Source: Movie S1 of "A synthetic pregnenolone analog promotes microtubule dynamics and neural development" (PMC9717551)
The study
The authors made chemical analogs of the neurosteroid pregnenolone (P5) that are meant not to be metabolized. They test these on microtubules in vitro and in cultured cells, and on developing mouse and zebrafish cerebellar neurons.

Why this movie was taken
It is the solvent control (DMSO, 0.01% by the methods) of a live-cell set; two companion movies show cells given P5 or an analog, compound #43. COS1 cells (monkey kidney line) were electroporated with CLIP-170 fused to the orange fluorescent protein mOrange, shown here in grey. CLIP-170 binds the growing plus ends of microtubules, where it appears as a comet. Imaging was on a DeltaVision fluorescence microscope with a 60x objective, and images were deconvolved. The methods give 2 s intervals for 1 min, but the file has 61 frames, so the true frame interval is unsure; no clock is printed. Single panel, scale bar 20 µm.

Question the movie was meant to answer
How do CLIP-170 comets behave in a solvent-treated cell, how long do they last and how far do they travel?

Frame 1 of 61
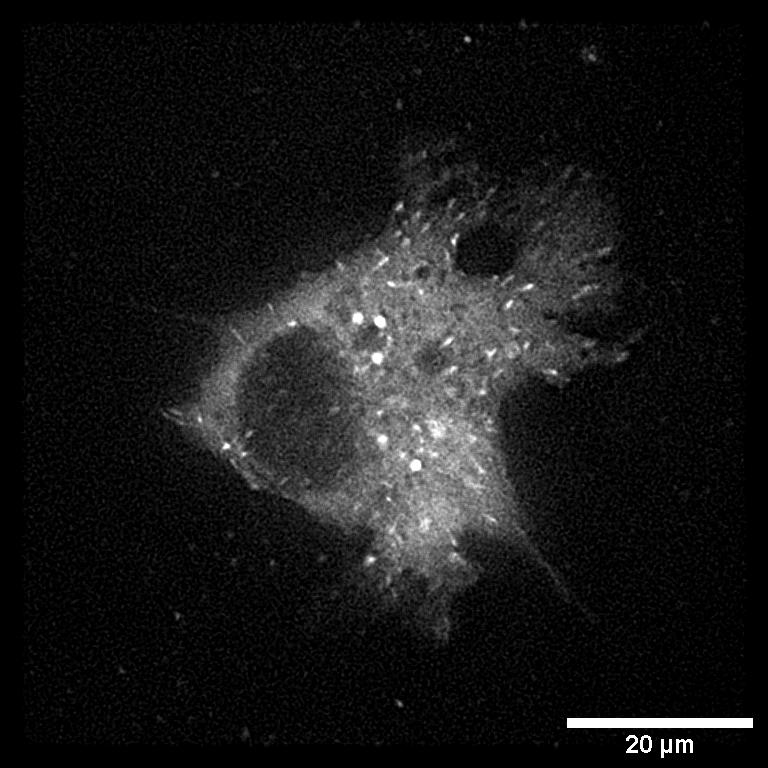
Microtubules in this COS1 cell are being caught in the act of growing: CLIP-170-mOrange marks many plus ends as short streaks, roughly 1-2 µm long. A microtubule grows by adding GTP-tubulin at its plus end. From other work, CLIP-170 is recruited there through EB1 and tyrosinated tubulin (PMC3303835), exchanges rapidly, and is lost as the lattice behind the tip matures. The comet is therefore a moving zone of binding, and it fades when growth stops. Pregnenolone is reported to bind CLIP-170 and favour its open, active conformation (PMC9286658); this DMSO cell gives the baseline comet lifetime and travel distance against which P5 and #43 are compared.

The cell is spread and polarized, with the nucleus to one side and a broad, thin lamella opposite. Much CLIP-170 remains soluble, giving a cytoplasmic haze that the nucleus largely excludes. In the lamella the comets lie mostly along radial lines toward the edge, as expected for microtubules growing outward from the cell centre, though one frame cannot prove direction. Comets near the nucleus are more varied in orientation. The few large, round, bright bodies beside the nucleus, about 1 µm across, are not comet-shaped. In other cells, including COS-7, overexpressed CLIP-170 gathers into membraneless, droplet-like patches (PMC8664194), so condensates of the tagged protein are the likeliest reading; vesicles are possible. The dark round areas in the cytoplasm are probably vacuoles.

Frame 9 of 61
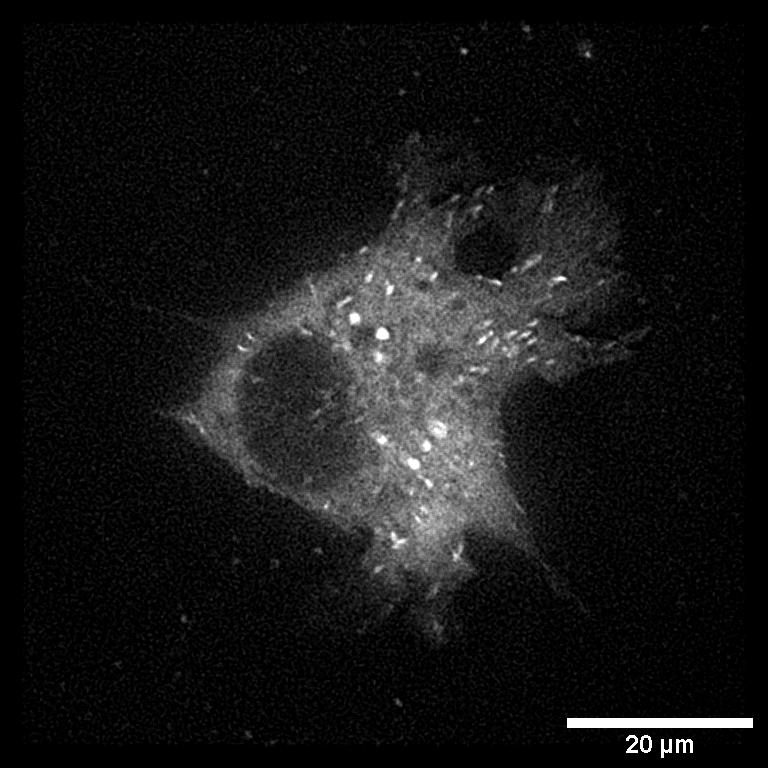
Microtubules keep growing throughout this interval while the cell outline barely changes, so the plus ends turn over much faster than the cell moves. In the lamella, a comet passing the large vacuole advances roughly 1.5-2 µm outward over about four frames, which supports the outward direction inferred earlier. No reliable speed follows without a known frame interval. By frame 9, many parallel comets occupy the arm pointing away from the nucleus, so several microtubules are growing there together, probably along a shared array. Other comets lie along the concave cell edge, aligned with the thin tail.

Most comets from frame 1 have no counterpart in the same place now: their tips have grown on, stopped or left focus. Faint streaks across the nucleus are probably microtubules growing above or below it.

One of the round bodies beside the nucleus moves about 1.7 µm in frames 1-5, along the edge of the small dark area, then stays near its new place; its two neighbours hardly shift, and the one nearest its new position dims, perhaps by leaving focus. The bodies are round and do not advance outward as comets do, so they are not growing tips. A condensate pushed or carried by microtubules would move this way, and so would a vesicle.

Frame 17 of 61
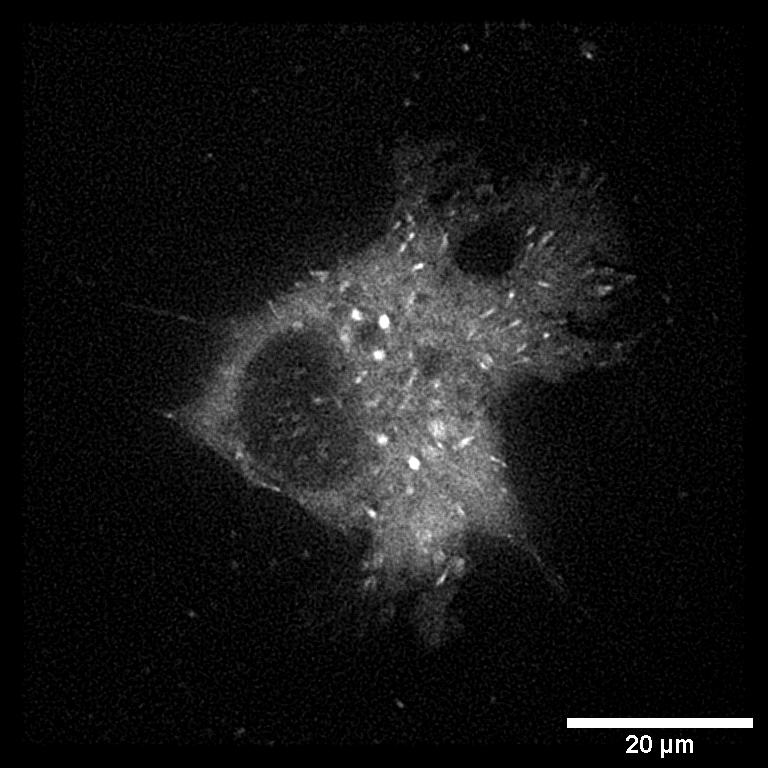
The microtubule array keeps renewing its growing tips rather than extending one fixed set. The crowded group at the base of the arm at frame 9 thins by frame 12, partly because tips advance: at least one comet can probably be followed outward along the arm from about frame 9 to frame 16, some 4 µm. Other comets follow behind it, and by frame 17 the arm base holds about half as many as at frame 9. Some tips probably paused or underwent catastrophe, losing CLIP-170, but exit from the focal plane would look the same. The number of comets in the whole cell is nearly unchanged, so this is local turnover, not an arrest.

Near the concave edge, what appears to be one comet advances about 1.5-2 µm outward between frames 14 and 17. If the interval is 2 s, that is roughly 0.3 µm/s, within the range reported for cultured cells, though this does not establish the interval.

The mobile round body beside the nucleus travels about 1.4 µm back toward its frame-1 position between frames 15 and 17, while its neighbours stay nearly still. Such a reversal means something local is pulling or pushing it, since the cell itself does not drift; it does not tell a condensate from a vesicle.

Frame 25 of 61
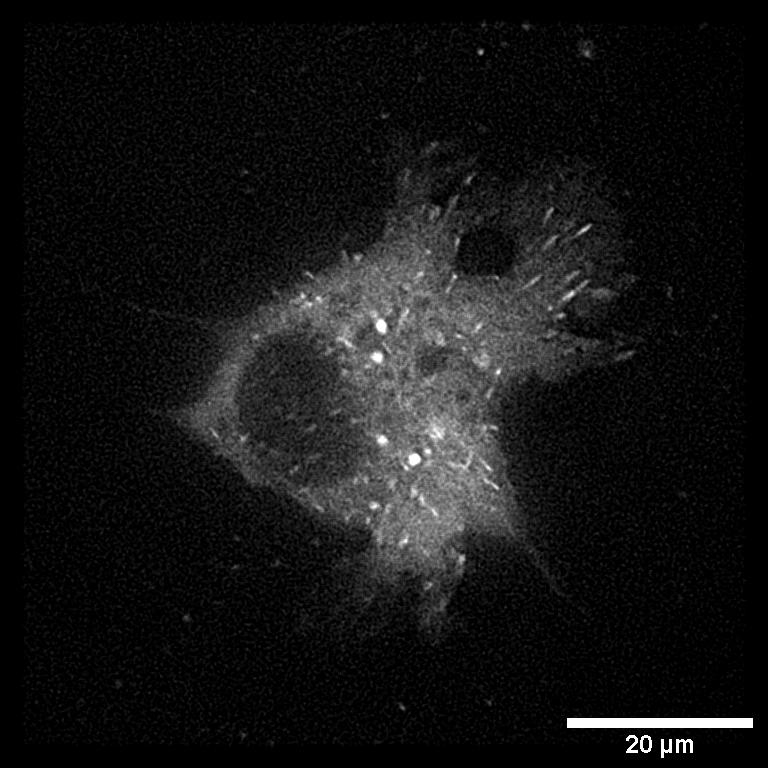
Microtubule growth is steady across the cell and densest in the outer lamella, where comets beyond the large vacuole rise in number at frames 18-20 and several run parallel toward the edge by frame 25. One comet there probably advances about 2.5-3 µm between frames 21 and 25, at least as fast as the earlier example. Some comets now look 2-3 µm long. In other work, longer comets accompany faster growth or a slower loss of plus-end binding sites, but blur or closely spaced tips could lengthen these.

Another tip appears to climb the vacuole's nucleus-facing side between frames 22 and 25, so the vacuole probably acts as an obstacle that the microtubule skirts. Near the concave edge, comets line up toward the thin tail by frames 24-25, so growth also feeds that end of the cell.

The round body farthest up the dark area's edge shifts toward the mobile body from about frame 17 and dims only slightly. At frame 23 the two look joined in one elongated shape, and by frame 24 only the mobile body is sharp. CLIP-170 condensates can fuse (PMC8664194), so fusion is possible. But the remaining body does not clearly brighten or enlarge, so passing out of focus is at least as likely.

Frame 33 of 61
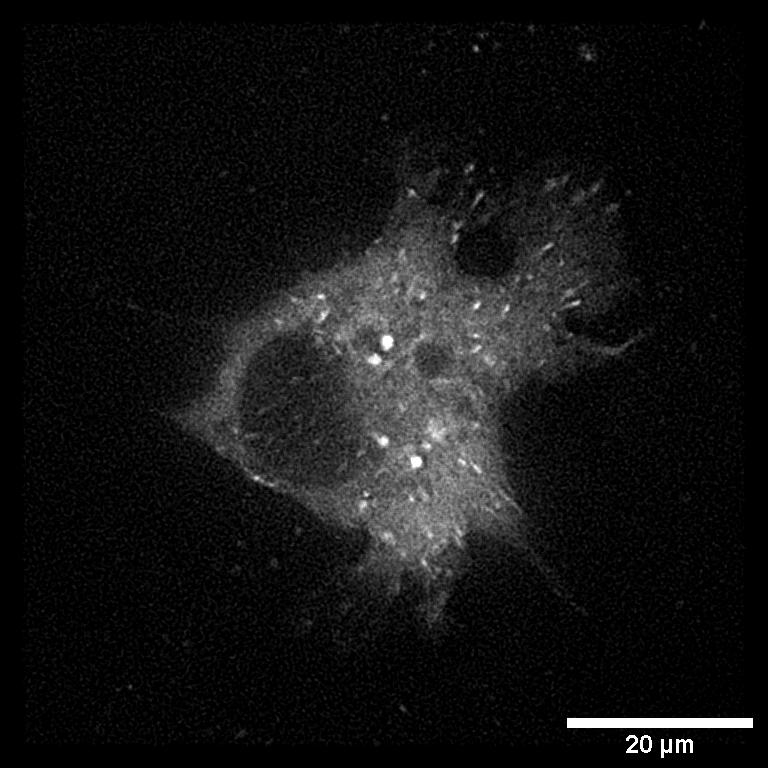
Microtubules keep growing into both the lamella and the thin tail, with tips continually replaced along similar routes. The bold parallel group beyond the large vacuole breaks up by frame 33, while other comets, mostly short and faint, now lie closer to the outer edge. Such an edge-ward shift fits continued outward growth, followed by CLIP-170 loss where tips stall or shrink, although individual tips cannot be matched across all these frames.

Along the concave edge, two comets lie in line at frame 28, each about 2 µm long and roughly 3.5 µm apart, with only cytoplasmic haze between them. They are two microtubules growing one behind the other, perhaps on a shared bundle; by frame 33 only weaker streaks remain there.

Beside the nucleus, the mobile round body moves about 2.3 µm toward its nearly still neighbour between frames 25 and 29, then partly back. It again keeps to the edge of the dark area, about as fast as a comet. Motor pulling or pushing by growing tips could both do this; in other cells, comets travel through CLIP-170 patches and deform them (PMC8664194). Where the lost body had been, a faint haze remains, so it may only be out of focus.

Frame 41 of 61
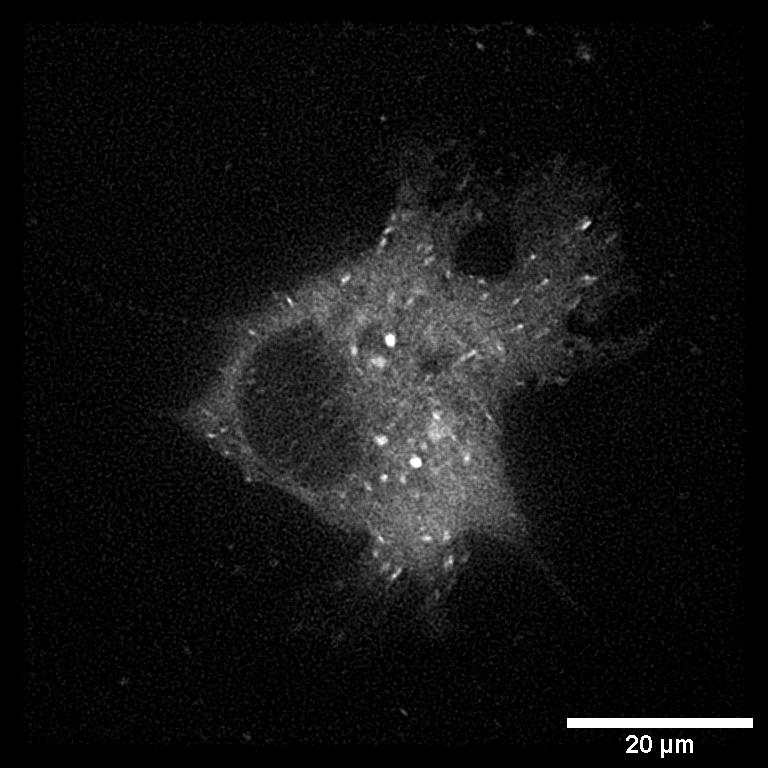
Microtubule growth carries on, but visible growing tips dip by about a fifth in frames 37-41, both around the nucleus and in the lamella. One round body beside the nucleus blurs at the same time, so a small change of focus may hide some tips, and a real lull cannot be excluded. In the outer lamella one comet still advances about 2 µm toward the edge between frames 38 and 41, roughly 0.7 µm per frame. That is similar to the earlier examples, so this tip is not obviously slowing as it nears the margin. Other comets now sit along the cell border beside the upper protrusion and in the lower lobe, while the tail has lost its strong streaks. At the base of the upper protrusion, two tips form a narrow V in frames 36-38, then short comets lie in line along the margin by frame 41. The microtubules there probably converge and follow the edge.

The mobile round body moves nearly 3 µm from its neighbour by frame 37, then returns by frame 41. Its repeated trips along the same short arc, while the neighbour stays almost still, argue against whole-cell drift. They suggest a body held near the rim of the dark area and moved along it, by motors or by growing tips.

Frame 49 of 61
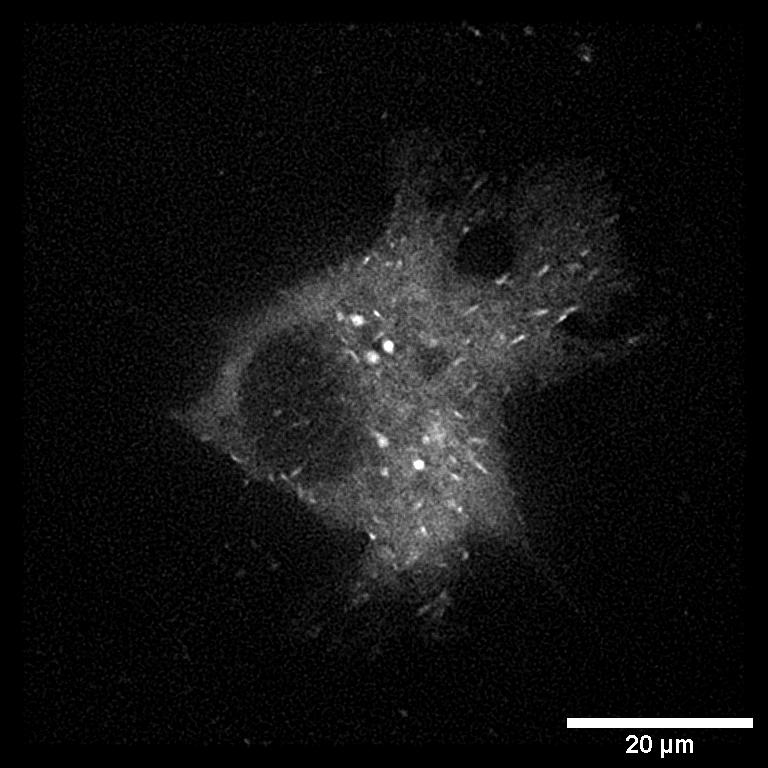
Microtubule growth continues, visible tips recover from the dip by frames 44-46, and the growing tips shift sites again. Along the margin of the upper protrusion, the lined-up comets probably advance about 2.5 µm toward its tip between frames 41 and 45, then are gone by frame 49. This supports growth guided along the edge, with CLIP-170 lost on stalling or catastrophe, or the tips leaving focus. In the lamella, several parallel comets each move roughly 0.5-1 µm outward between frames 48 and 49, matching earlier steps. Fresh comets also point toward the tail base and lie along the border beside the nucleus.

Near the nucleus, a third round body sharpens in place between frames 42 and 46, and its lower neighbour also brightens. They probably entered the focal plane rather than gathering new CLIP-170. The third body lies almost exactly where one was lost around frame 23, so it is probably that same body back in focus, which makes fusion less likely. The mobile body now shifts less than 1 µm. All three border a dark round area, probably a vacuole, so tethering to its rim could explain the earlier back-and-forth motion, weakening the case for motor transport.

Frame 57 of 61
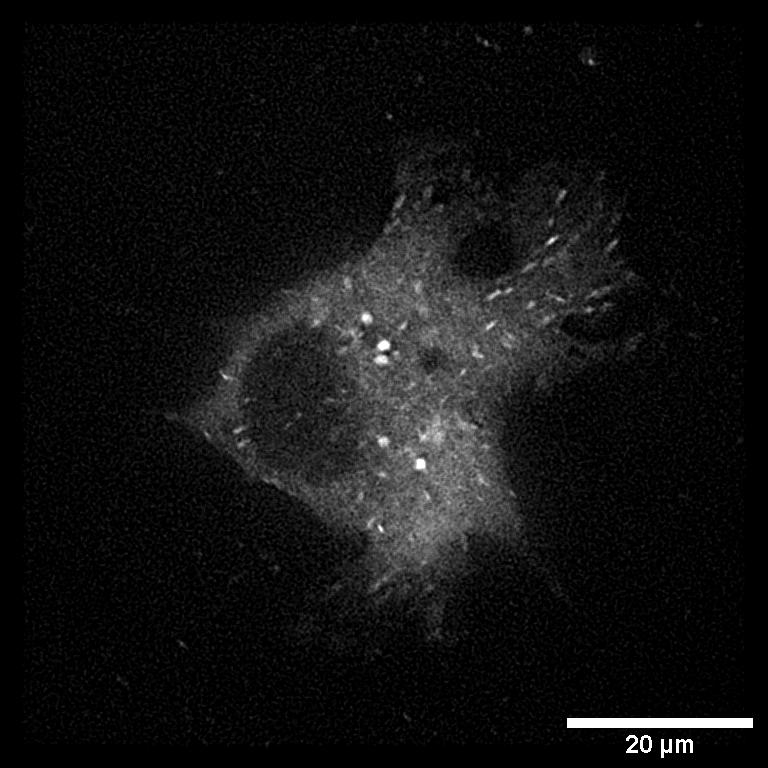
Microtubules keep sending new growing tips along routes used before, so the array is renewed without an overall rise or fall. Whether each new tip is a newly nucleated microtubule or a rescued one cannot be seen, because shrinking microtubules carry no CLIP-170 comet. Along the upper protrusion's margin, sparse at frame 49, comets are back by frames 50-51. One can probably be followed for about 4 µm toward the protrusion between frames 49 and 55. This recurrence strengthens the case for edge-guided growth. In the outer lamella one comet continues toward the edge until frame 55 after about eight frames and 5-6 µm, so some microtubules grow for longer than the brief examples suggest. New parallel comets lie beyond the large vacuole by frame 57, each stepping roughly 0.6-0.7 µm between frames 56 and 57, as before.

Beside the smaller dark area near the outer edge, a strong CLIP-170 streak shifts only about 2 µm between frames 49 and 54, then weakens. Successive tips sharing a path would explain this, but one slowed tip could too. The tail base becomes quieter while comets appear around the nucleus's far side.

The three round bodies each shift about 0.5-1 µm in different directions, while those lower in the cell stay put. That fits local shifting around a shared vacuole, though separate transport remains possible.

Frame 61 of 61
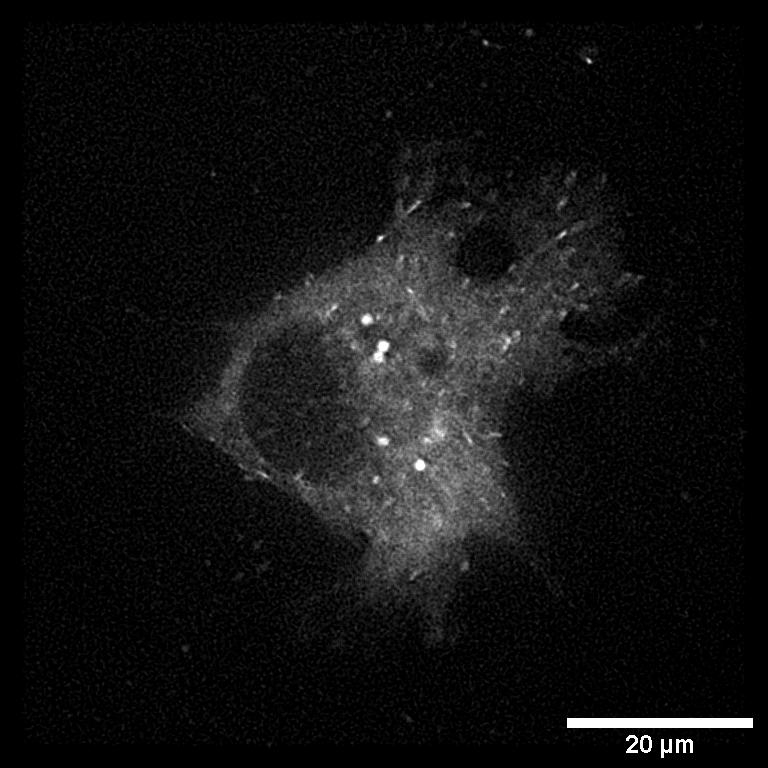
Microtubule tips are still turning over at the end of the movie, with no cell-wide arrest. The parallel comets in the lamella are numerous through frames 57-60 and sparser by frame 61, while others line the edge beneath the nucleus. At the upper protrusion, one comet moves roughly 1.5-2 µm along the margin toward its tip between frames 59 and 61, again consistent with edge-guided growth. Another approaches the border between lamella and lower lobe.

Beyond the large vacuole, one comet advances about 2 µm between frames 57 and 60, and at frame 61 CLIP-170 sits where that comet was two frames before. Successive tips probably share that path, so a match between frames can jump from one tip to the next. Most comets could be followed for about 4-6 frames and 2-3 µm, and the clearest for 8-10 frames and 5-7 µm. These are minimum values for lifetime and travel wherever a tip left focus.

The round bodies persist and barely shift. Two now touch without merging, which leaves their identity open: condensates can fuse, but need not at every contact.

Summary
Microtubules in this solvent-treated COS1 cell keep growing from frame 1 to frame 61, while the cell outline stays nearly fixed. CLIP-170 marks their plus ends; from other work, it binds through EB1 and tyrosinated tubulin (PMC3303835) and is lost when growth stops. Comets, mostly 1-2 µm long, point outward through the lamella, and almost all that could be followed there moved toward the edge. The active sites shift: comets crowd the base of the arm by frame 9 and thin there by frame 12, the outer lamella is busiest around frames 18-26, and visible tips dip by about a fifth in frames 37-43 before recovering. A slight focus change may explain that dip. Comets run along the upper protrusion's margin in frames 41-45, 50-56 and 59-61, with scattered ones earlier. Individual tips therefore come and go, probably through stalling, catastrophe or leaving focus, without cell-wide arrest. The cell's CLIP-170 signal falls by about 30% by frame 61, steadily and probably from bleaching, so faint late comets may be missed. With no clock, times can only be given as frames.

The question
The movie answers this in frames, not in seconds. CLIP-170 comets in the control are brief and mostly move outward, with new ones replacing those that vanish. Among 175 comets followed for at least four frames, the middle half lasted 4-6 frames and travelled about 1.9-3.3 µm (median 5 frames, 2.5 µm). About one in seven lasted 8 frames or more, and the clearest long runs covered 5-7 µm, for example in the outer lamella in frames 47-55. Leaving the very short ones out raises these figures, while tips leaving focus lower them. The typical step is about 0.6 µm per frame and does not change through the movie: 0.3 µm/s if the interval is 2 s, or twice that at 1 s. Successive tips sharing a path make some matches insecure. One control cell cannot show any effect of P5 or #43.

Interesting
First, comets repeatedly run along the upper protrusion's margin (frames 41-45, 50-56, 59-61). The cortex or an older microtubule bundle may guide growth there. I am fairly sure of the recurrence but not of the cause. Co-imaging tubulin and actin, then perturbing actin, would test it.

Second, tips follow one another along the same routes: two comets lie in line about 3.5 µm apart near the concave edge at frame 28, and CLIP-170 returns to the same lamella path at frames 57-61. Successive tips may follow shared bundles, or rescue may occur repeatedly at the same sites. I am confident of the succession, not of its cause; faster imaging with labelled tubulin would separate these.

Third, three bright round bodies sit around a dark area beside the nucleus, while those lower in the cell barely move. One travels back and forth along the dark area's edge over about 3.5 µm, reversing several times (for example frames 1-5, 15-17, 25-29, 31-37 and 37-41). Another looks joined to it at frame 23, disappears, and returns at almost the same place by frame 46, probably through focus. Overexpressed CLIP-170 forms membraneless condensates in other cells (PMC8664194), which is the likeliest identity, but vesicles on a vacuole remain possible. Whether motors or growing tips move the body is unknown. Membrane markers, z-stacks, bleaching recovery and lower expression would help.

